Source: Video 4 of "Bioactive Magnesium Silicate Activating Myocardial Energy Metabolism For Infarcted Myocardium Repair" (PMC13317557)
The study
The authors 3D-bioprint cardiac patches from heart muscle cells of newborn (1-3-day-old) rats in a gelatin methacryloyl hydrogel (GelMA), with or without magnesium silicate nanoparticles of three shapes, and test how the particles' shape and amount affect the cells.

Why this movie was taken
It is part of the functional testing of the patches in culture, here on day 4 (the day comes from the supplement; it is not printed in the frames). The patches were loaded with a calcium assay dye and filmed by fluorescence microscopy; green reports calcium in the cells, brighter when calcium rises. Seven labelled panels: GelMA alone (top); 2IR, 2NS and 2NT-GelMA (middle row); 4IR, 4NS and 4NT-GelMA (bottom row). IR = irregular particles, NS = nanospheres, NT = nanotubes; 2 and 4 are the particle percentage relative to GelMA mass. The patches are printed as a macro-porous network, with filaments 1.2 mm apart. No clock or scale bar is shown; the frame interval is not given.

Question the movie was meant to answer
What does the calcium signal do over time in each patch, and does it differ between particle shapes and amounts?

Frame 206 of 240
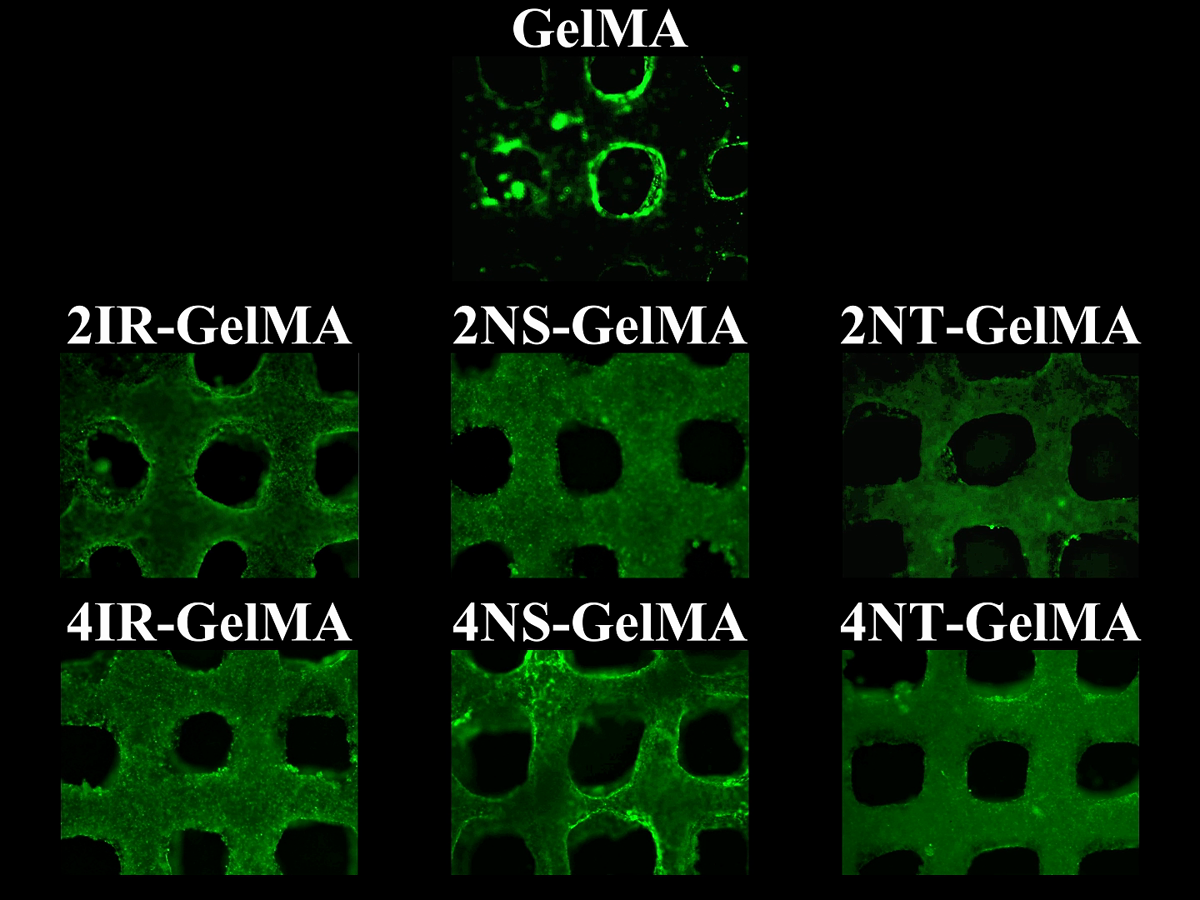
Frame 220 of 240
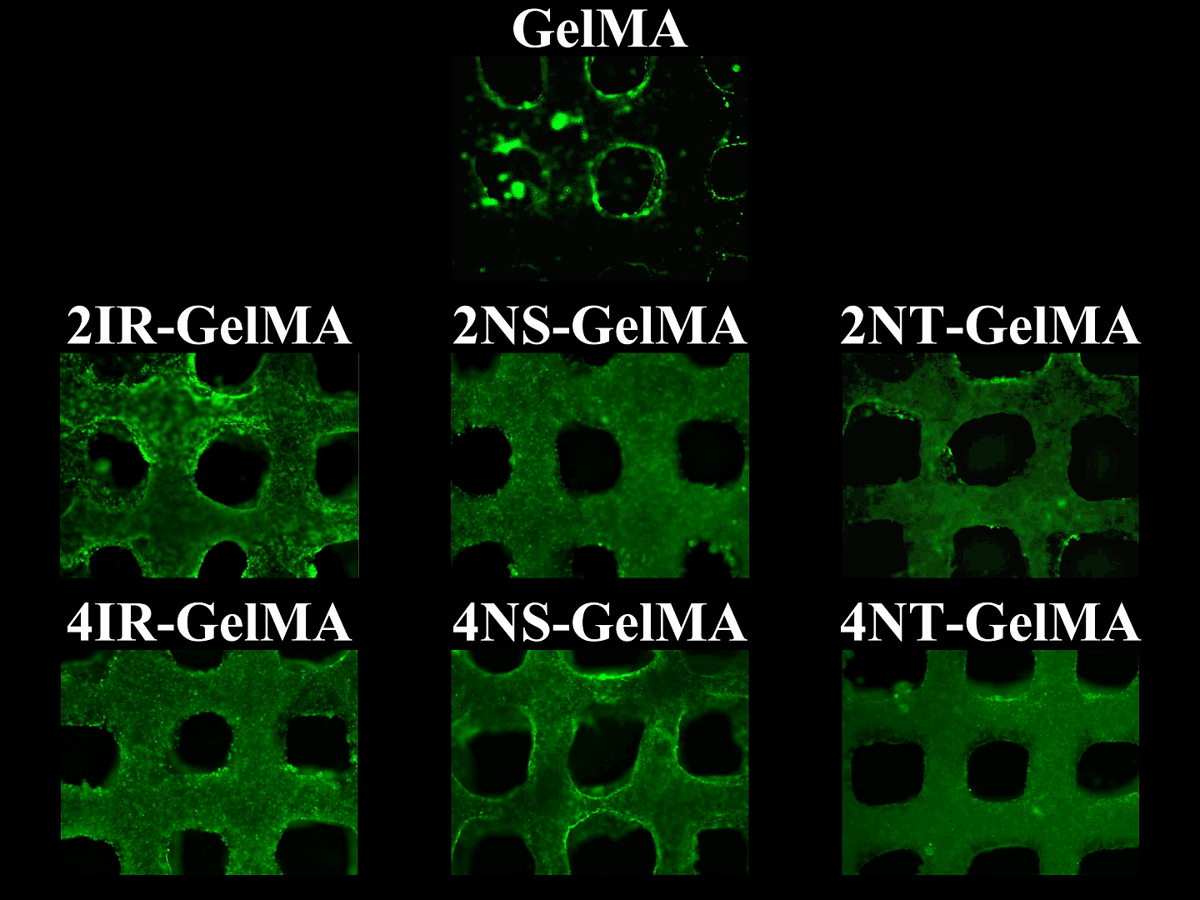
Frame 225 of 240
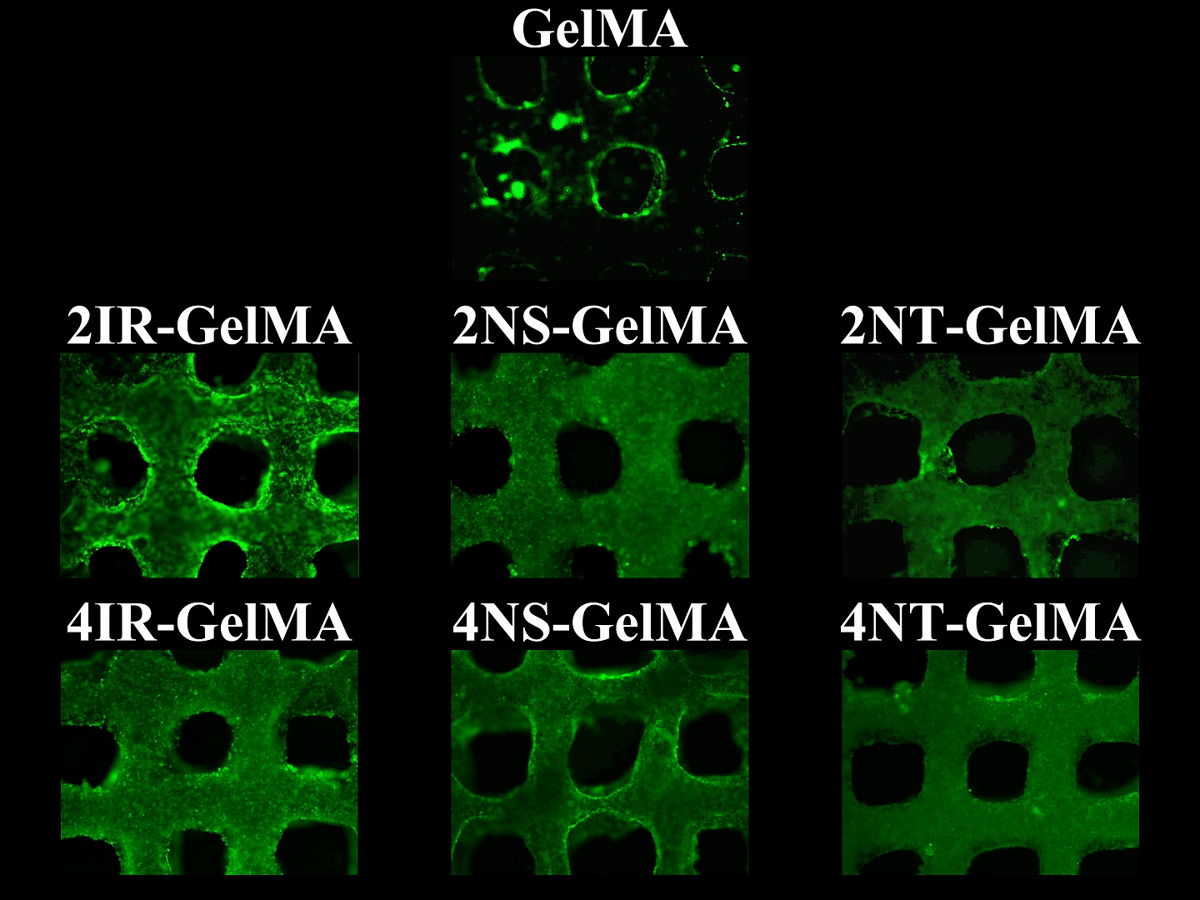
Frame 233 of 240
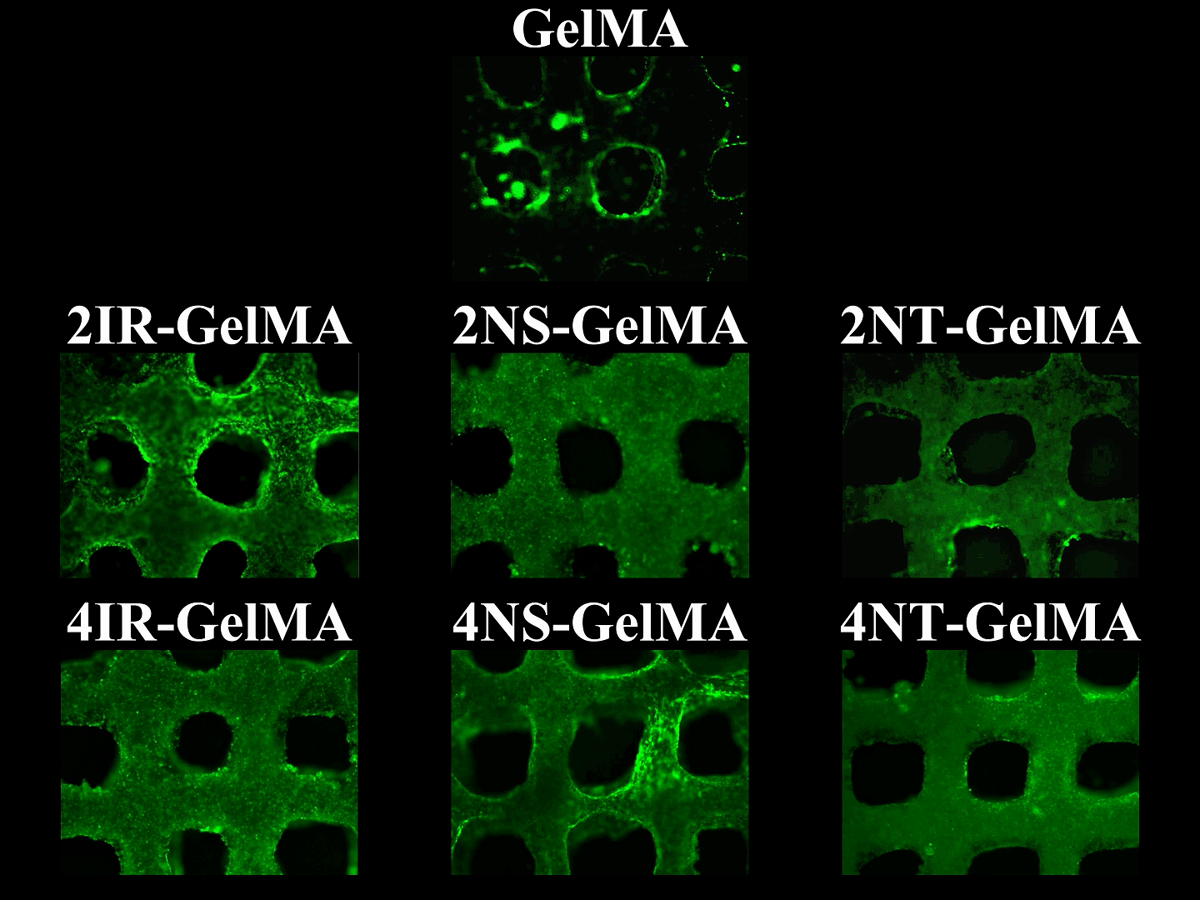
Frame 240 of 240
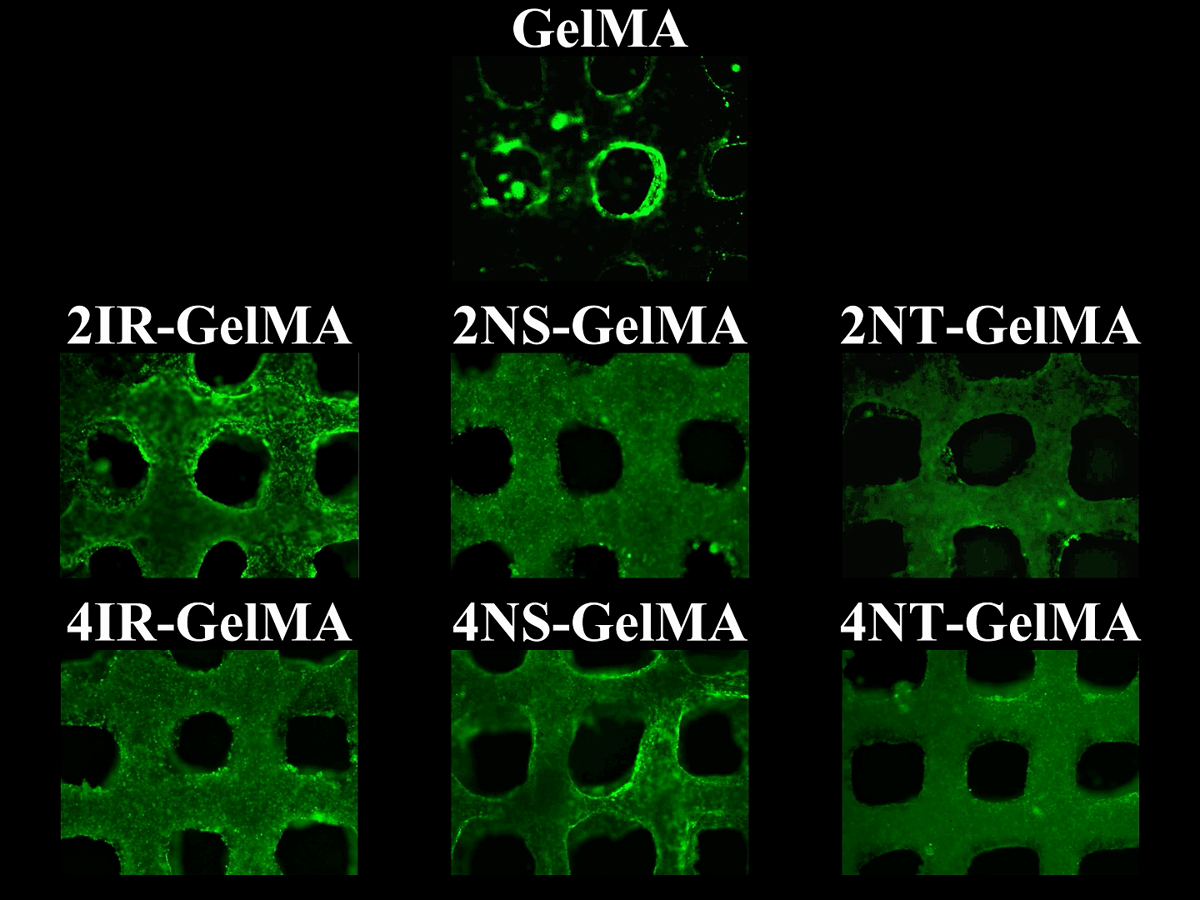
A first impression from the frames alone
2IR switches from isolated beats to rapid alternating refiring without returning to rest. Seen: after a long rest (about 185-219), separated sites flare at 220 and nearly the whole patch is bright at 225-226. The upper region is still bright at 233 and 240, its two junctions rising in turn about every seven frames, while the lower junctions decay. Earlier 2IR beats (10, 35, 69, 128, 171) all relaxed before the next. Known: cardiac excitation can circulate around a hole or be driven by a fast focal source. Inference: a beat entering at several sites may have met partly recovered tissue and started re-entry around a pore, or triggered firing in calcium-loaded cells. The panel is refreshed about every five frames, so a seven-frame period is near the sampling limit, and the movie ends before the rhythm can be seen to persist or stop.

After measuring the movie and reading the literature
Printed heart patch suddenly refires without resting
In the last second of the film, the upper part of one printed rat heart patch stops giving isolated beats and refires about every 0.3 seconds before its calcium has settled, while most of the lower part gives one beat and relaxes; why is untested.

What cannot be settled comes first: the mechanism is untested. The film samples about three images per cycle, the upper pore is cut by the frame edge, and the film ends during the episode. Figure S6, the paper's own day-4 trace figure, could not be opened.

What is seen is solid. Through most of the film the 2IR patch gives isolated calcium beats, its upper and lower halves firing largely independently. Near the end the upper half changes. The upper-left junction rises from rest at 219-220, falls only halfway, and rises again at 227, 234 and 240; the upper-right junction follows at 224, 231 and 239, in 3 of 3 complete cycles. The lower-left junction and the central pore's lower rim fire once and decay smoothly, which rules out splicing, gain and focus; the lower right does refire at 239-240. In real time, inferred from the paper's 10 s axis, the rate is about 3.4 Hz.

The first reader's account needs correcting. The 152 and 166 beats were already an incompletely relaxed pair, and the top-left frame edge rises first, at 215. The junctions do not alternate as two sites: one wave passes from left to right in every cycle.

The wave enters from the top-left edge. That edge also rose before the upper-left junction in 4 of 4 beats starting from rest or near it, which favours a source at or above it. I put fast focal firing at about 45%, re-entry round the upper pore at about 30% and several sources at about 20%. Against re-entry, the pore-side strip of the right strut rises only once and no return path is seen. Re-entry round the central pore is contradicted.

The run is unusual but not isolated. Two consecutive intervals of nine frames or less occur in 1 of 22 calcium panels, in 3 of its 43 tiles. Single short intervals occur in 10 other panels, and a looser count finds more unrelaxed refiring in day-7 2IR than here. Fig. 4a plots such day-7 beats without comment. Day 4 is described only as 'several rhythmic Ca2+ flows'.

Spontaneous re-entry with a 255 ms period is known in newborn-rat monolayers (PMC4452796) and at 2-4 Hz in human cardiomyocyte rings (PMC7070090). What is left as new is the printed porous setting. One episode in one patch says nothing about particle shape. A faster, longer, wider-field recording would decide.

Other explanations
Re-entry around the UPPER pore, half out of frame: about 30%. For: abrupt onset, fixed order in 3 of 3 cycles, and the right strut's outer part refires at 231 and 239 (0.94, 0.99) with UR. Against: the shared entry edge with ordinary beats; the right strut's pore-side strip rises once only (0.71 at 231, then 0.54 at 240); the return path is never seen; at 148 the wave entered with UR before UL, so direction was not fixed earlier.
Re-entry around the CENTRAL pore (first reader): contradicted, its lower rim does not refire.
Several off-frame sources or reflection: about 20%. For: upper left and bottom right enter together at 219 and 239-240. Against: same upper order each cycle.
Display, splice or codec artefact as the whole explanation: about 3%; lower tissue decays smoothly in the same frames.
One slow decaying transient: excluded by three refires.

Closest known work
Nearest: PMC4452796 (passages read). Newborn-rat cardiomyocyte monolayers, calcium mapping; mostly focal activity, with spontaneous re-entry on glass at a stable 255 ms period. Same cell type, signal and nearly the same period; differs in being a flat monolayer with the whole core mapped. Left as new here: only the setting, a 3D-printed porous patch, and one burst of unknown mechanism.
PMC7070090 (passages read): human iPSC-cardiomyocyte rings round a pillar with spontaneous re-entrant calcium waves at about 2-4 Hz. Same idea of tissue round a hole; differs in species, full ring in view, persistence for days.
PMC10604593 (passages read): review of rotating waves pinned to obstacles in engineered cardiac tissue.
PMC4370870 (opened by search terms): neonatal rat cells on fibre mesh; the terms matched only its reference list.
Searches on printed or porous patches with re-entry showed no matching report among returned titles and openings; this is not proof of absence.

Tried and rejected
Splice or loop: rejected, lower tissue decays monotonically. Frame blending: most first-of-pair frames are not linear blends of their neighbours. Central-pore circuit: contradicted. Circuit round the upper-left pore: the left-edge tissue does not refire. Looser refire counts found unrelaxed refiring in most panels, which goes against calling it special to this patch; only the strict two-in-a-row count singles it out, and that threshold was chosen after the looser counts. A check failed for memory. A lag-correlation test of UL against UR was computed in a check but its output was cut off, so it is not used.

